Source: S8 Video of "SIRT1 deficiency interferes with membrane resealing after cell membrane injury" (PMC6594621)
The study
The authors ask what the protein deacetylase SIRT1 does in skeletal muscle, using muscle-specific knockout mice and, in culture, laser wounding of the plasma membrane of mouse C2C12 muscle cells.

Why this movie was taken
It is the Sirt1 knockdown half of a pair; the other movie shows cells given control siRNA. C2C12 myoblasts were transfected with Sirt1 siRNA (30 nM) and tested at 48 h. The medium contains FM1-43 (green), a dye that does not cross intact membranes and reports entry through a damaged one. A 1 x 1 µm area was irradiated with a 405 nm laser, five times over about 20 s, after about 20 s of imaging before injury. Single-panel confocal view, 100x objective; 55 frames, about 5 s apart, with a printed clock running from 0 to about 4 min 36 s. The white arrow is not explained for this movie; it probably marks the laser target. No scale bar is shown.

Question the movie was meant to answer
How does FM1-43 fluorescence in the wounded cell change over time after laser injury when Sirt1 is knocked down?

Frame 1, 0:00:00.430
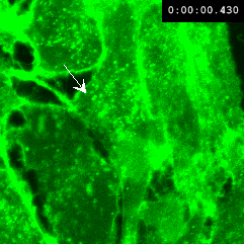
These C2C12 myoblasts, confluent and treated with Sirt1 siRNA, are still in their pre-injury state, about 20 s before the laser fires. Each cell depends on its plasma membrane to keep out calcium and FM1-43. The dye inserts into the outer leaflet and fluoresces strongly only in lipid, so cell borders are bright while the cell-free gaps, though filled with dye-containing medium, stay dark. The many cytoplasmic puncta are probably endocytic vesicles that carried labelled membrane inward, so this baseline signal does not by itself mean leakage. Smoother, dimmer areas may be nuclei.

The arrow points to the edge of a punctate cell bordering a triangular gap, and that edge shows no local burst of dye. Some neighbours and borders are already very bright, so entry will be easiest to judge as a rise above this cell's own baseline.

A tear there would let in calcium and expose internal membranes to the dye. In other muscle work, calcium recruits annexins, dysferlin and vesicles that patch the hole within tens of seconds, and dye entry then levels off. The experiment asks whether cells depleted of SIRT1, a deacetylase, still reseal this way. Continued filling would suggest they do not, but only comparison with control siRNA cells can attribute that to SIRT1.

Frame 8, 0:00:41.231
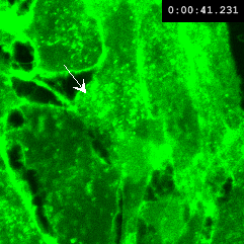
The punctate cell at the arrow has now been wounded and is taking up FM1-43 through its damaged membrane. Its label held steady through about 20 s, rose slightly beside the gap by 32 s, then climbed clearly by 41 s, matching the expected laser window. This supports reading the arrow as the target.

The rise is strongest just inside the targeted edge and fades deeper into the cell, as expected if dye enters at a small hole and is captured by the first internal membranes it meets, probably ER and vesicles. The previously dim cytoplasm between the puncta fills in, so rearranged endocytic vesicles alone are a poor explanation. Neighbours stay near baseline, arguing against a general focus or staining change.

Calcium is presumably entering too, but no patch is resolved. Because irradiation may only just have ended, this early rise shows injury, not yet failed repair; whether it levels off will be the test.

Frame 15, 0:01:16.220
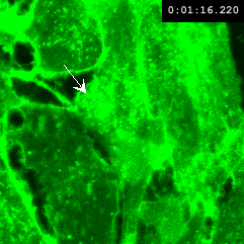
The wounded cell is still gaining FM1-43 at least 35 s after irradiation should have ended, and the label now spreads along the cell's length, so its membrane has probably not fully resealed. The cytoplasm just inside the target filled quickly and nears the display limit by about 0:51, as expected if dye is captured first by membranes next to the hole. From there label reaches the far border, then runs both ways along the cell: into the smoother cytoplasm beside the rounded neighbour, where it appears from about 0:56, and past the dim area that may be a nucleus, more weakly with distance. This delayed, graded arrival suggests that both regions belong to the wounded cell.

Spread of dye already inside could explain some of the extension, but not easily the brightening of almost the whole filling region at once. A narrow strip within it stays dimmer than its flanks, although it too gains label.

Adjacent cells change little, so the leak remains confined to the injured cell. No patch or membrane cap is resolved. Because the display can hide further entry beside the wound, the distant cytoplasm is the better place to judge it. Slow or incomplete repair fits, but its link to SIRT1 loss still needs the control.

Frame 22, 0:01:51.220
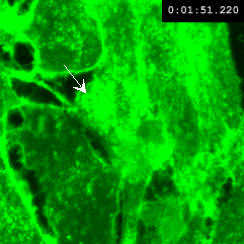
The wounded cell is still accumulating FM1-43 at least 70 s after irradiation should have ended, so its membrane has probably still not sealed fully. The gain now shows best away from the target: the cytoplasm toward the far border fills in, the dim strip brightens, and label pushes further along the cell both ways, through the smooth cytoplasm beside the rounded neighbour and past the oval. Dye is probably still entering and partitioning into more distant ER and vesicle membranes. Redistribution could explain part of the spread, but the wound side does not dim as the distant cytoplasm brightens, although near-saturation there could hide a modest loss.

Deeper in the labelled area, a smooth oval stands out more sharply as its surroundings brighten. It is a better candidate for a nucleus, which has few internal membranes, than the narrow strip I suggested earlier.

The bright corner where the wounded cell meets its neighbours below the target has begun to fade, with a step down at about 1:46 to 1:51. An edge may be letting go or pulling back there, though ordinary motility or a small focal change at that edge would look similar. The large neighbour and the rounded cell stay near baseline, so uptake remains local. I see no clear plateau or repair cap.

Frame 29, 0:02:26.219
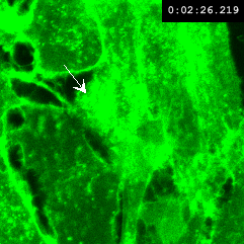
The wounded cell is still gaining FM1-43 at least 105 s after irradiation should have ended, at about three quarters of its pace in the previous 35 s. The gain looks small beside the wound because that cytoplasm is close to the display limit; it is plain further away. The smooth cytoplasm beside the rounded neighbour and the cytoplasm beyond the oval both brighten, and label starts to enter the narrow process past them, probably an extension of the same cell. Continued entry through an incompletely sealed membrane would do this, although dye moving on from membranes near the wound could contribute. The slowing cannot by itself be read as repair, because a shrinking hole, approach to equilibrium and the display limit would all slow the visible rise.

The once-smooth cytoplasm now shows small rings and curved tubules, emerging since about 1:51 to 2:01. Dye has probably reached organelles, either ER or mitochondria, and calcium may be reshaping them; injured human myoblasts fragment their ER near a wound (PMC6639303), but no organelle or calcium marker was used here.

The corner below the target has lost its sharp bright edge, and the dark space beside it is slightly larger. The oval stays dimmer than its surroundings, which still fits a nucleus. Neighbouring cells keep their overall brightness while their puncta shift, so the leak remains confined to the injured cell.

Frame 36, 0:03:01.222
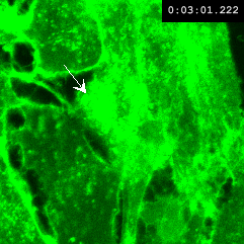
The wounded cell keeps gaining FM1-43 at least 140 s after irradiation should have ended, more slowly than before but well beyond the flicker. Beside the wound almost nothing more can be displayed, so the change shows in cytoplasm that still has range: beside the rounded neighbour, beyond the oval, and along the narrow process, where label moves outward and brightens steadily. My inference of continuing entry therefore still stands as a possibility, but dye carried outward from membranes near the wound could supply part of this gain, and the saturated zone cannot show whether it is losing any.

The rings and curved tubules in the formerly smooth cytoplasm grow brighter and more distinct, as expected if dye is still reaching these organelle membranes; some may also be swelling, which I cannot measure here.

Below the target, a dimmer margin now separates the bright cytoplasm from the fading corner. The labelled cell contents, or the edge itself, may be drawing back from it. The dim strip and the oval remain distinct, although each has gained a little label.

Neighbouring cells stay near baseline as their puncta shift, and no repair cap is resolved. This late, slowing uptake needs the control cells' time course for comparison.

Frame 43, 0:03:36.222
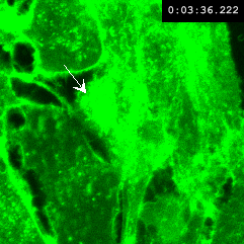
The wounded cell is still taking up or spreading FM1-43 at least 175 s after irradiation should have ended. The zone beside the wound looks finished only because it is at the display limit. Label climbs most clearly in the narrow process, far from the wound, which now brightens faster than in the previous 35 s, and it also rises beside the rounded neighbour, beyond the oval and in the dim strip. Overall filling has slowed since the first minute but has not stopped. A small persistent leak would explain this; outward movement of dye already inside a sealed cell could explain some of it, and I cannot separate the two.

The strip has gained a good deal of label in this interval, so it is not closed to the dye, but it remains dimmer than both flanks and may simply hold less membrane. The oval likewise stays distinct while slowly brightening, which could include light from labelled cytoplasm above or below a nucleus.

The organelle-like rings and curves persist. The cell stays spread, without visible rounding or large blebs, so whatever calcium entered has not caused gross collapse, even though the corner below the target continues to fade. Its neighbours remain near baseline.

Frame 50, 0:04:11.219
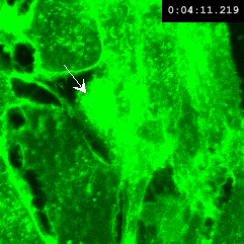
The wounded cell is still brightening at least 210 s after irradiation should have ended, though more slowly than before. The cytoplasm beside the wound is at the display limit and the far border nearly so, and neither can report further entry. Elsewhere FM1-43 keeps rising: clearly along the narrow process, and by smaller steps beside the rounded neighbour and beyond the oval. The delay with distance fits dye moving outward through the cell from the wound, captured by membranes on the way. Whether new dye is still feeding that movement through an unsealed hole, or dye already inside is being shared out, cannot be told from this signal.

The dim strip has now steadied, still below its flanks, which supports a membrane-poor region. The oval gains a little more label but remains distinct.

In other myoblast work, a plateau in FM1-43 is read as repair and an unabated rise as failure (PMC7432481). This cell shows a slowing rise without a clear plateau, which suggests slow or incomplete sealing; whether SIRT1 loss is responsible depends on the control cells.

The dark space beside the corner below the target has enlarged a little further. Neighbours remain near baseline with shifting puncta, and the injured cell stays spread.

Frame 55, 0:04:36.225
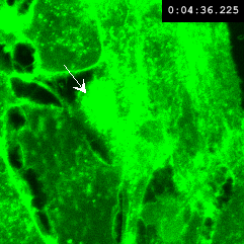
The wounded cell has nearly levelled off in most places over the last 25 s, but not in all. At least 235 s after irradiation should have ended, the narrow process far from the wound still gains FM1-43 at about its earlier pace, and the oval brightens slightly. The cytoplasm beside the rounded neighbour and beyond the oval has little further gain, and beside the wound the display limit hides any. The dim strip and the oval keep their contrast, so both still look poorer in labelled membrane than their surroundings.

The whole response is therefore a rapid local rise at the wound, followed by label moving along the cell for the rest of the recording, with a slowing but unfinished rise. The cell ends heavily labelled but still spread, with ring-like and curved organelles in cytoplasm that was smooth before injury, and with its corner below the target drawn open, beside neighbours near their baseline.

Prolonged entry through a slowly closing hole probably explains much of this. A hole that stayed open while nearby membranes approached equilibrium, or late redistribution after sealing, could give a similar curve. Only the control siRNA cells can show whether SIRT1 loss increased or prolonged the uptake.

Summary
These C2C12 myoblasts rely on an intact plasma membrane to exclude FM1-43, which fluoresces strongly once it enters lipid. Before injury (0:00), the target cell carried labelled borders and puncta, probably endocytic vesicles. Its signal held through about 20 s, rose at the target by 32 s and climbed clearly by 41 s, matching the expected laser window. The cytoplasm beside the wound neared the display limit by about 0:51. Label then moved along the cell both ways, arriving later with distance: beside the rounded neighbour from about 0:56, beyond the oval by about 1:11, and in the narrow process from about 2:00. The distant cytoplasm kept brightening to the end, more slowly with time. Dye probably entered through the wound and bound successive internal membranes. From about 1:51 to 2:21, rings and curved tubules emerged in cytoplasm that had been smooth. The cell stayed spread and without gross blebbing, although its corner below the target faded and opened. Neighbouring cytoplasm stayed near baseline. Calcium entry and repair proteins were not imaged, and no repair cap was resolved.

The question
After Sirt1 siRNA, FM1-43 fluorescence in the wounded cell rises from 0:32, spreads, and keeps rising at a falling rate through 4:36 without a true plateau. Averaged over the labelled cell, about 40% of the displayed gain was in place by 1:16, 72% by 2:26 and 90% by 3:36. The real late gain is probably larger, because the clipped part of the labelled area grew from almost none to nearly 30%; the apparent plateau beside the wound is this limit. Compare 0:00, 1:16 and 2:26 for the rise, and 3:36 with 4:36 in the narrow process for the late gain. In the paired control siRNA movie, on the same clock, the cell at the arrow hardly changes through about 3:00 and then rises modestly, roughly a fifth of the rise here. That contrast, and the slowing but unfinished rise, fit slow or incomplete resealing after knockdown (other myoblast work reads a plateau as repair, PMC7432481). One cell of each, with unmatched starting label and unknown wound size, cannot prove that SIRT1 loss caused it, and late spread could be redistribution after sealing.

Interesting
First, the rings and curved tubules. They probably are ER or mitochondria, first revealed by dye and perhaps then reshaped by calcium. In the high-power Sirt1 siRNA movie, thin labelled tubules thicken into bulbs and rings over the same minutes, whereas the control high-power cell takes up little dye. ER fragments near wounds in human myoblasts (PMC6639303), and mitochondria fragment after wounding in several systems (PMC9712903). My confidence is moderate to high that organelles are labelled, moderate that they change shape, low about identity. ER and mitochondrial reporters with FM1-43, with and without external calcium, would test it.

Second, a dim strip and a smooth oval persist inside the labelled cytoplasm through 4:36, although both gain label. They may be membrane-poor regions, the oval perhaps a nucleus. I am moderately confident about low membrane content, less about identity. Nuclear and ER markers with z-stacks would test this.

Third, the bright corner below the target loses about half its signal, with a step near 1:46 to 1:51, and the dark space beside it grows by about 40% by the end, while the middle of the slit against the large neighbour keeps its width. Local contraction or loosened adhesion could pull the edge back, but ordinary motility or focal change there could also do it. My confidence is low to moderate. Membrane and actin markers, unwounded controls and myosin inhibition would test it.

